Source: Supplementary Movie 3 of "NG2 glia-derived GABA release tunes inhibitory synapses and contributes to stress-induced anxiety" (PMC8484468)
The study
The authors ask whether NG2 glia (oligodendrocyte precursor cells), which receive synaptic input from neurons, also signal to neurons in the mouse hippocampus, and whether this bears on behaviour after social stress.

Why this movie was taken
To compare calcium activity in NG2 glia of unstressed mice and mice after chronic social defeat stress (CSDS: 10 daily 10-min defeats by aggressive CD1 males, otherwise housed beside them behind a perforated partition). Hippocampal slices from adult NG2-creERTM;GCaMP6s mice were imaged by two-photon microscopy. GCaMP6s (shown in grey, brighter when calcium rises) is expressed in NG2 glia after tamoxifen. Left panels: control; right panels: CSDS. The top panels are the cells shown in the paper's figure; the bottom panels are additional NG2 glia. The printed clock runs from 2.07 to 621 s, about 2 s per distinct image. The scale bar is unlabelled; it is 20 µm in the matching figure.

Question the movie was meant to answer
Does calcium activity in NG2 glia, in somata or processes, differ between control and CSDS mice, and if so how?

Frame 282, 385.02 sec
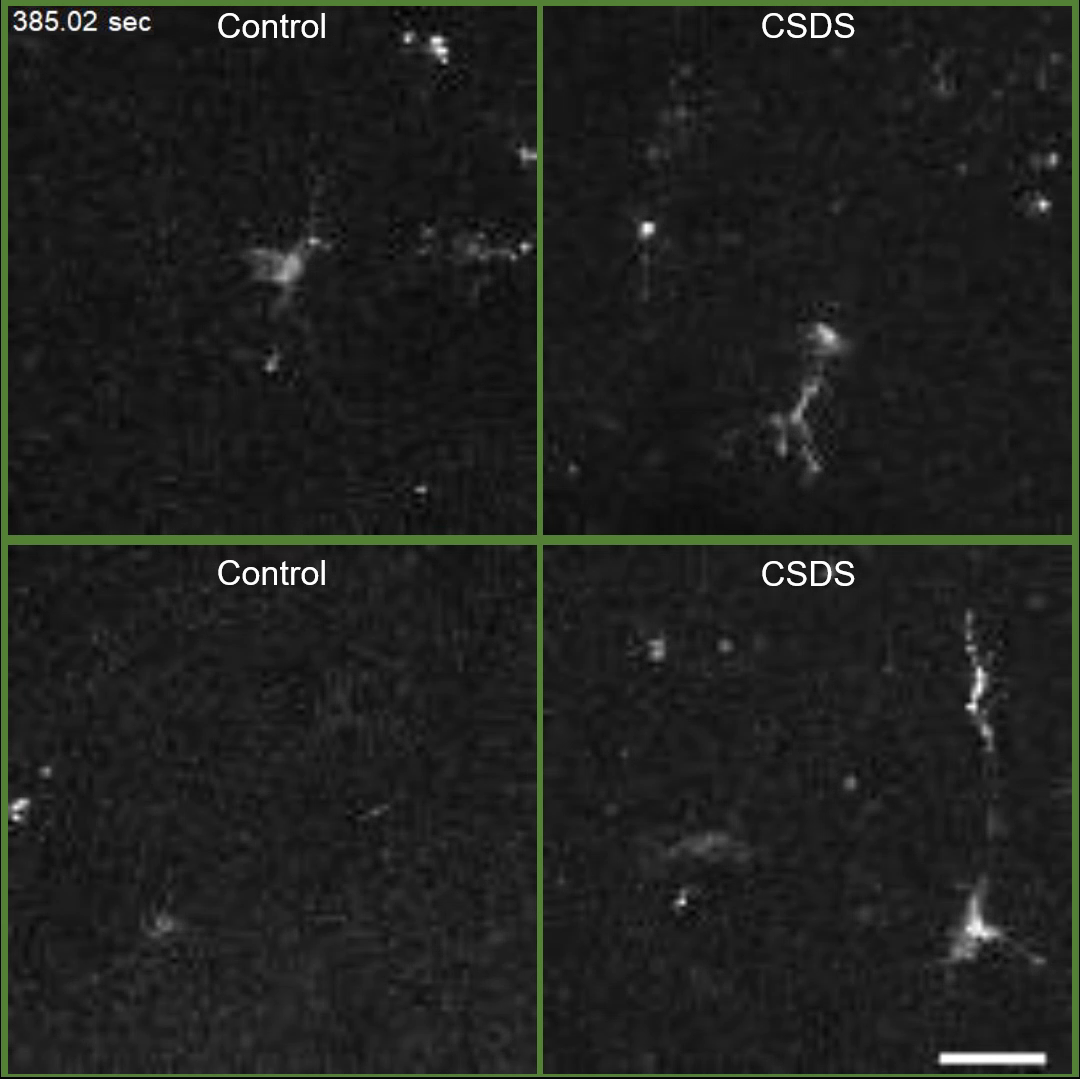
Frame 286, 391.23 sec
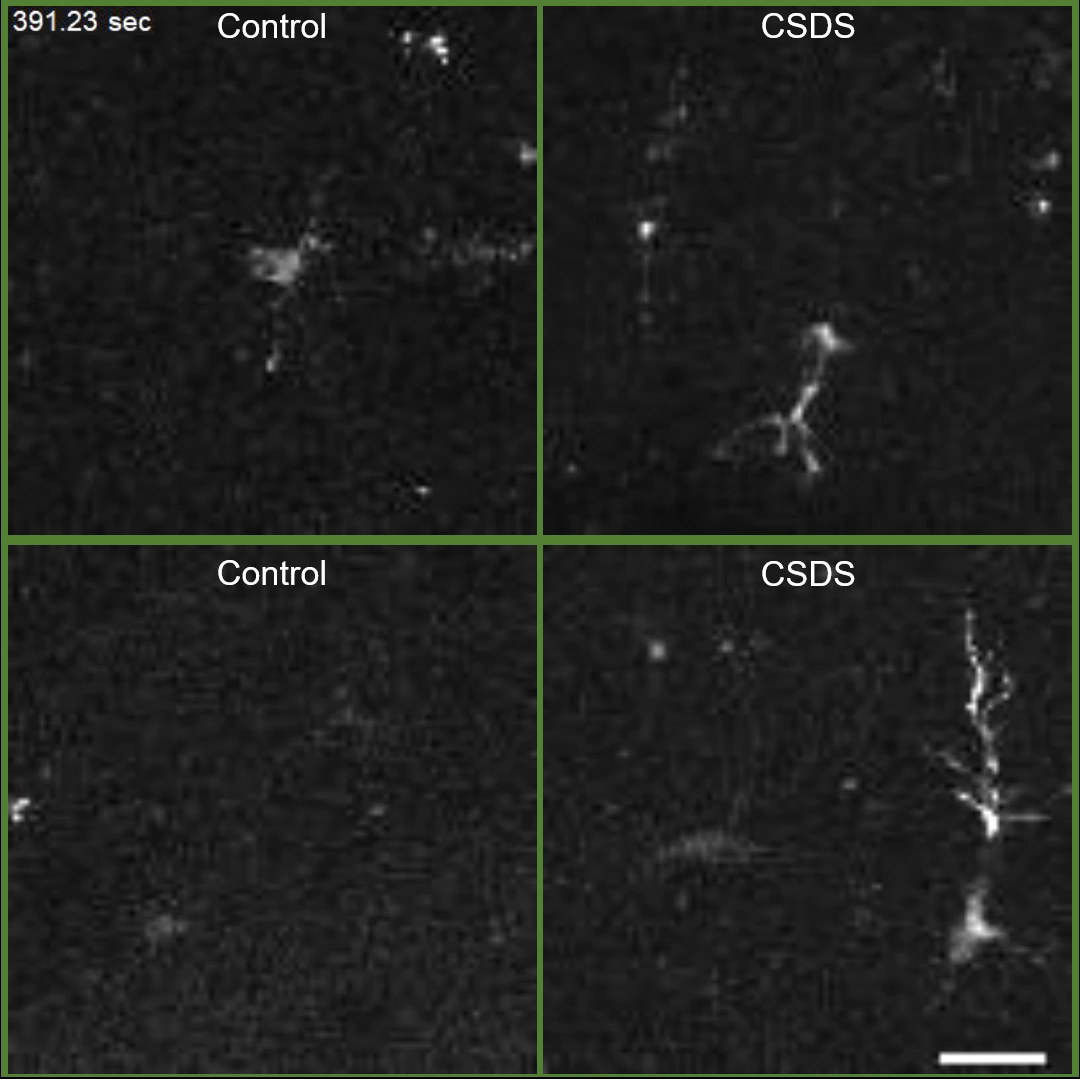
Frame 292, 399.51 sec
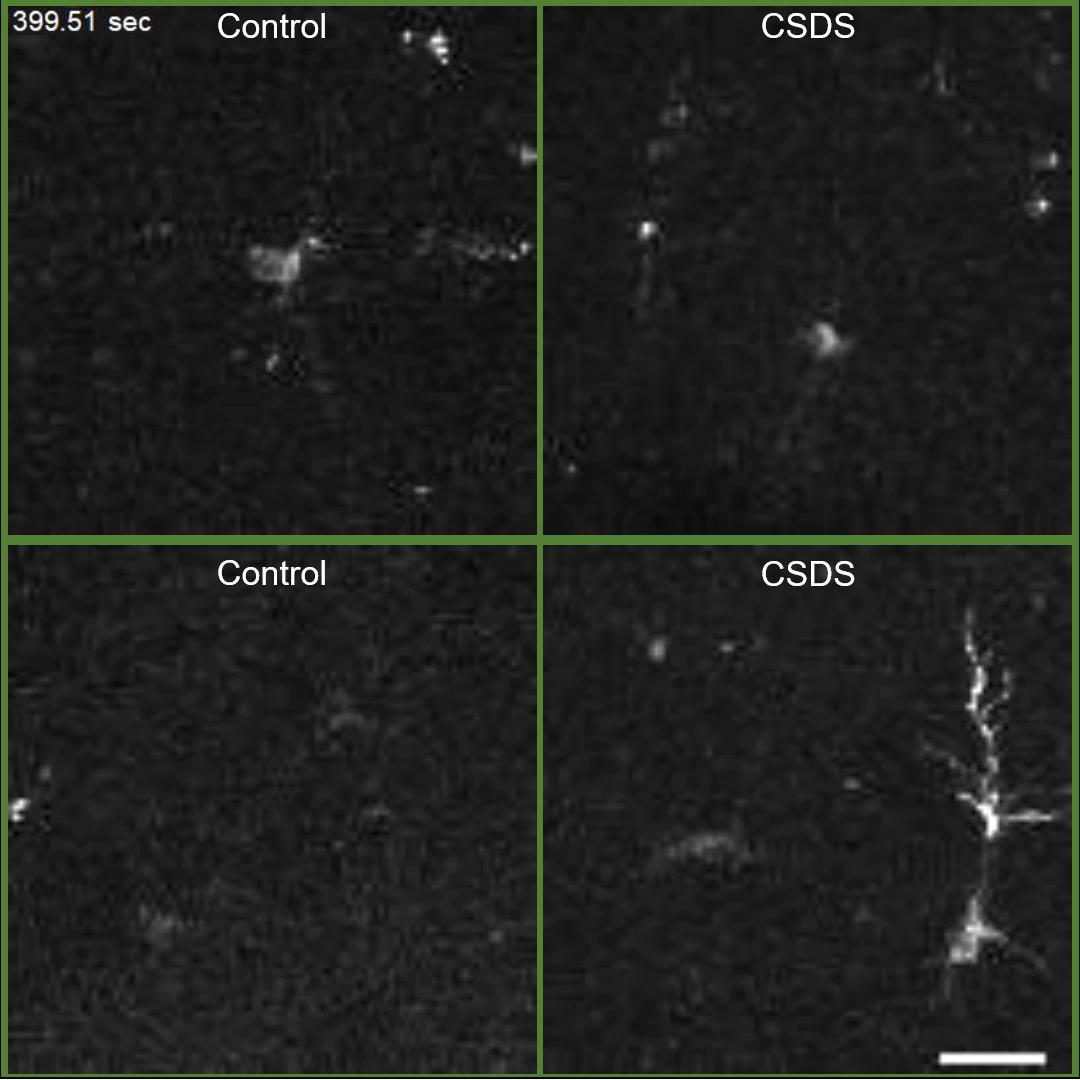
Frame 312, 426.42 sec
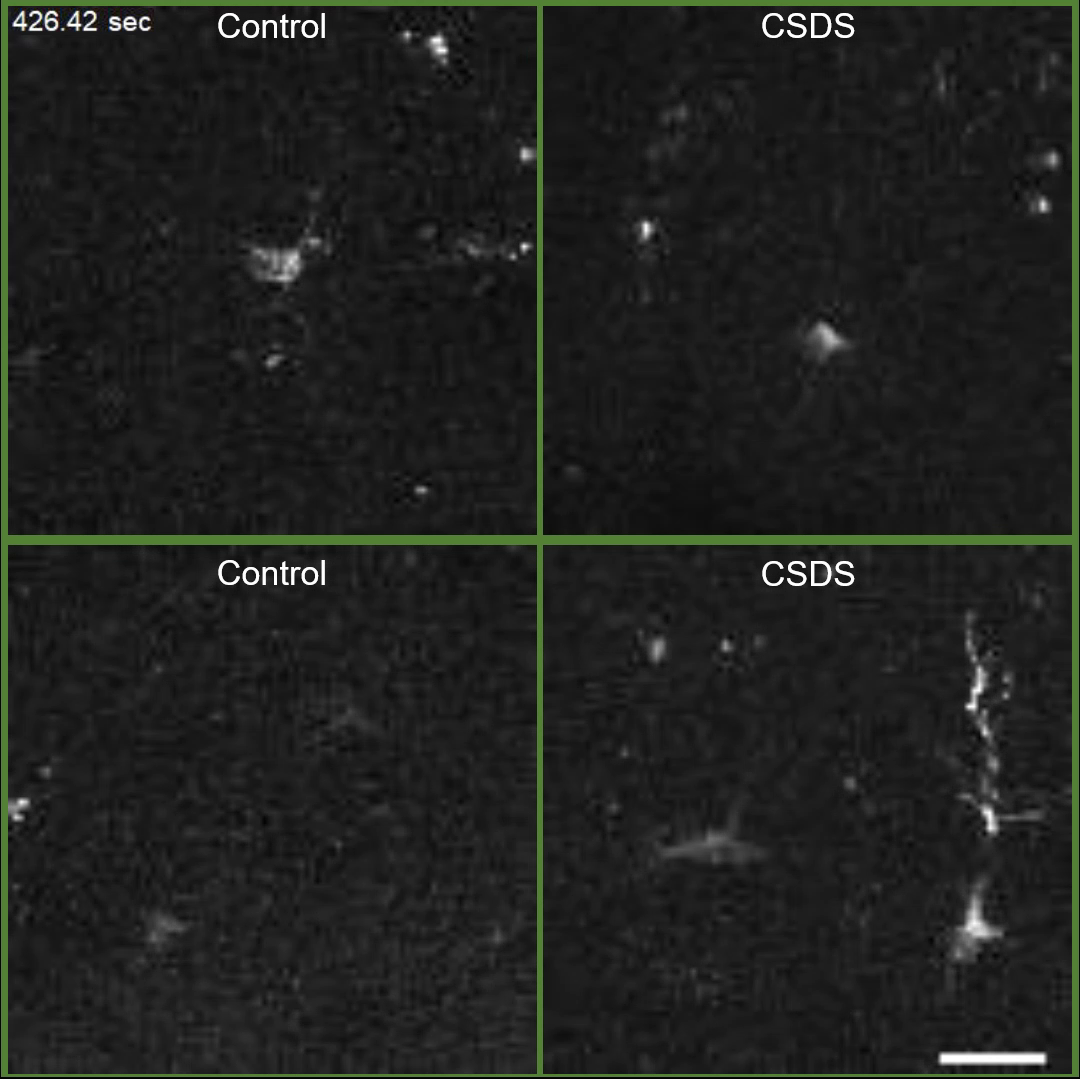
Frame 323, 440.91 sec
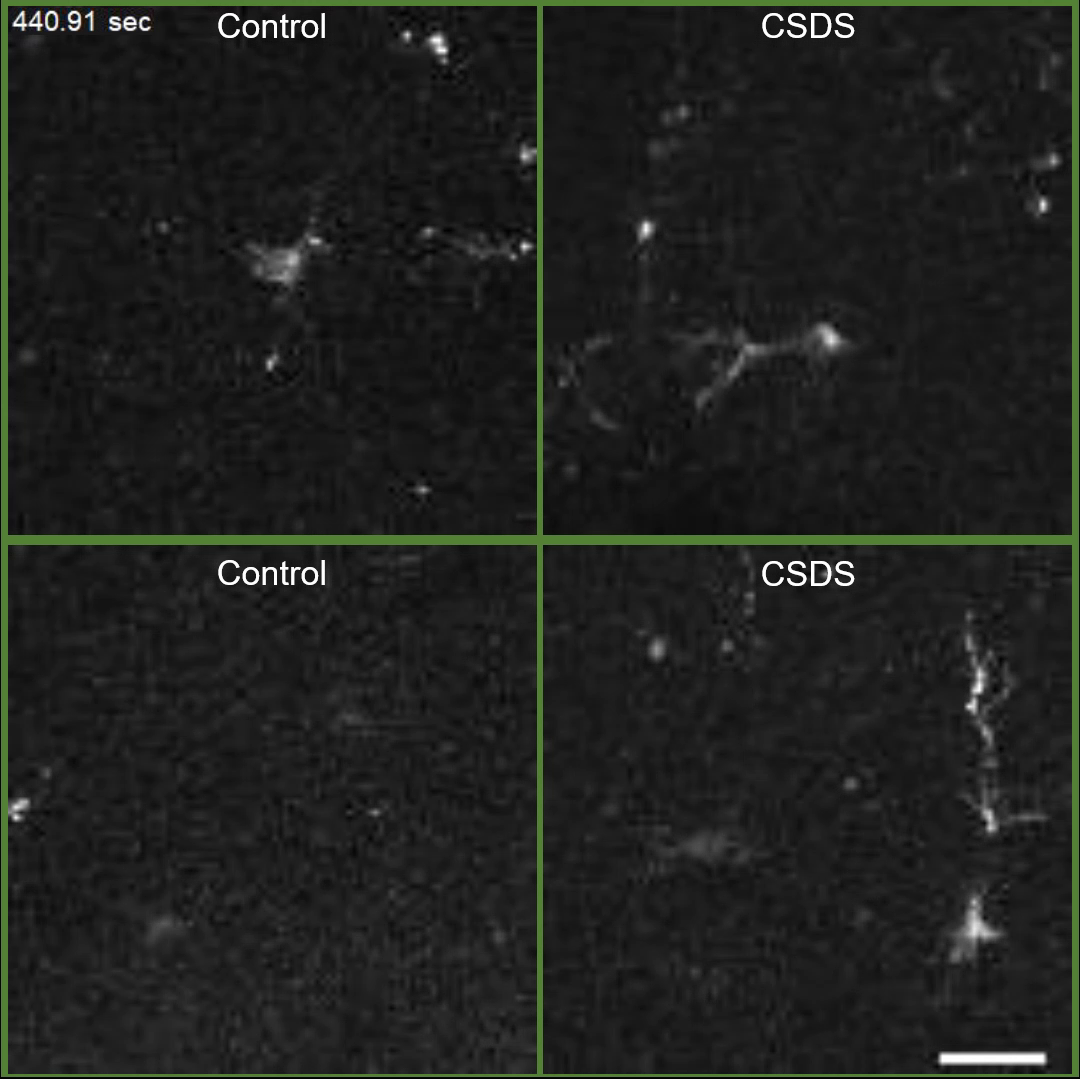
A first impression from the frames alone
One branch holds calcium high for about 190 s while a neighbouring cell's branch clears in about 6 s. Seen: the distal trunk lights by 385 s, is still bright at 550 s, falls to about half near 571 s, partly relights near 598 s and is a trace at 621 s. In the same field the left cell's fork lights at 461.6 s and is nearly gone at 467.8 s. Established: GCaMP6s decays over seconds, so indicator kinetics cannot explain minutes. Inference: the branch has a high-calcium state fed by continued store release or entry, which could support prolonged local secretion or process remodelling. A local injury or calcium overload in a strongly expressing cell is the main dull alternative.

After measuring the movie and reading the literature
One glial branch held calcium high three minutes
In a brain slice from a stressed mouse, the outer part of one branch of a labelled glial cell lit up within seconds, stayed bright for about three minutes and dimmed from the cell-body side outward, although nearby twigs of the same cell had earlier brightened and cleared within seconds.

What cannot be tested comes first: nothing was manipulated, so the cause of this event is unknown, and it was seen once. Of 81 fast-onset process events in four panels, one contains a segment held for about 190 s. Averaged over the whole branch it lasts 52 s, barely longer than a 50-s event in another process of the same cell. The unusual thing is the outer 23 um.

NG2 glia signal mostly in their thin processes. In the lower stressed-mouse field, the outer trunk of the right-hand cell goes from dark to near full brightness between 383 and 385 s; the tip leads, and the lowest node band follows by 389 s. The stalk to the cell body brightens briefly at about 400 s, while the soma shows only a small change; its larger rises come later, near 457 and 499-515 s.

The branch then dims unevenly. Time above half-maximum is 17 s in the stalk, 37-46 s in proximal twigs, 52 s at the node, 93 s midway and 184-195 s in the outer trunk and tip. The lit zone retreats outward.

A slow indicator is an unlikely cause: twigs on the same branch had earlier lit and cleared in about 4 to 16 s. The outer trunk itself gave no earlier brief event, so its own clearing speed is not measured. Drift or focus does not fit, since registration is stable and adjoining segments end up to 150 s apart. That calcium was resupplied or cleared slowly is therefore inference.

Local overload remains the main rival. For it: a bright cell, a beaded outline whose contrast grows, a second long event in the same cell, a trunk left at about 15% of peak and a stalk dimmer than before. Against it: a flat trunk baseline beforehand, no loss or swelling, a kept bead pattern, and a new transient in mid-trunk and a side twig at 598 s. Cell identity rests on the mouse line.

Holds of 30-50 s in other processes suggest a range of durations. The longest control event was 29 s, but two control fields with 18 events cannot support a link to stress.

The paper plots frequency and amplitude, not duration, and its figure uses the upper cells. In the nearest paper opened, OPC events last 1-1.5 s; long events are cited for nascent myelin sheaths. What remains new is the duration in an NG2 glial branch, subject to two papers that could not be opened. The test needed is duration per segment across many cells at two laser powers, then removal of external calcium or store depletion during a plateau.

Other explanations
1. Local injury, photo-activation or calcium overload in a strongly expressing cell (~25%). For: abrupt onset, beaded outline, bright soma, second long event in this cell just before (358 s), incomplete recovery, stalk dimmer afterwards, bead contrast up. Against: no visible loss or swelling of the process, graded decline, new transient at 598 s. Laser power was not varied and the movie ends at 621 s, so not excluded.
2. Misrecombined neuron or other NG2-lineage cell rather than NG2 glia (~10%). For: triangular soma, thick trunk with oblique twigs. Against: authors present it as NG2 glia. No marker in this movie.
3. Fused rapid transients under 2-s sampling (~25%, compatible with the main reading as its fine structure). For: ripples in side twig and mid-trunk. Against: distal trunk declines smoothly from 83 to ~60 over ~140 s.
4. Ordinary tail of the event-duration range, not a separate state (~50%, compatible with the main reading). For: 52 s over the full footprint against 50, 39 and 33 s for others. Against: distal segment alone 184-195 s.
5. Indicator kinetics alone, focus, repeated frames or display scaling (<3%); distal-segment unloading was not itself measured.

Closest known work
Nearest opened, PMC10709653 (passages): OPC process microdomain transients in mouse cortex in vivo, mean 1.27-1.44 s; an alpha1-adrenergic agonist lengthens them 1.9-fold. Same: process-confined OPC calcium. New here: a segment held ~190 s.
PMC12148935 (passages): cites earlier high-amplitude, long-duration events in nascent zebrafish myelin sheaths. Same: long local calcium in the lineage. Differs: sheaths, not adult NG2 glial branches.
PMC7438061 (passages): spontaneous local transients in cultured oligodendroglia last a few seconds and need store-operated entry and store release; a possible mechanism only.
PMC5052029 (passages): compartmentalised NG2-cell dendritic calcium through voltage-gated channels; supports branch confinement.
PMC13318057, PMC11151195, PMC8567174, PMC10767123, passages only: no minutes-long OPC process plateau found.
PMC5742537 and PMC6316190: could not be opened.

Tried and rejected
Repeated frames, drift, clipping and global bleaching as causes: rejected. First survey was contaminated by bright debris and slow drift; replaced by a fast-onset survey of dim processes, which weakened the claim by giving 52 s for the whole branch. It may still split or merge events. dF/F discarded, baseline near zero. A link to stress is not claimed: event counts come from one field per panel. A claim of full recovery was dropped (trunk 13.5 against 1.6; stalk 3.2 against 6.3). The other cell's fork was demoted to a secondary comparison in favour of same-cell twigs. All ten searches used; no returned title or opening described a minutes-long OPC process plateau.

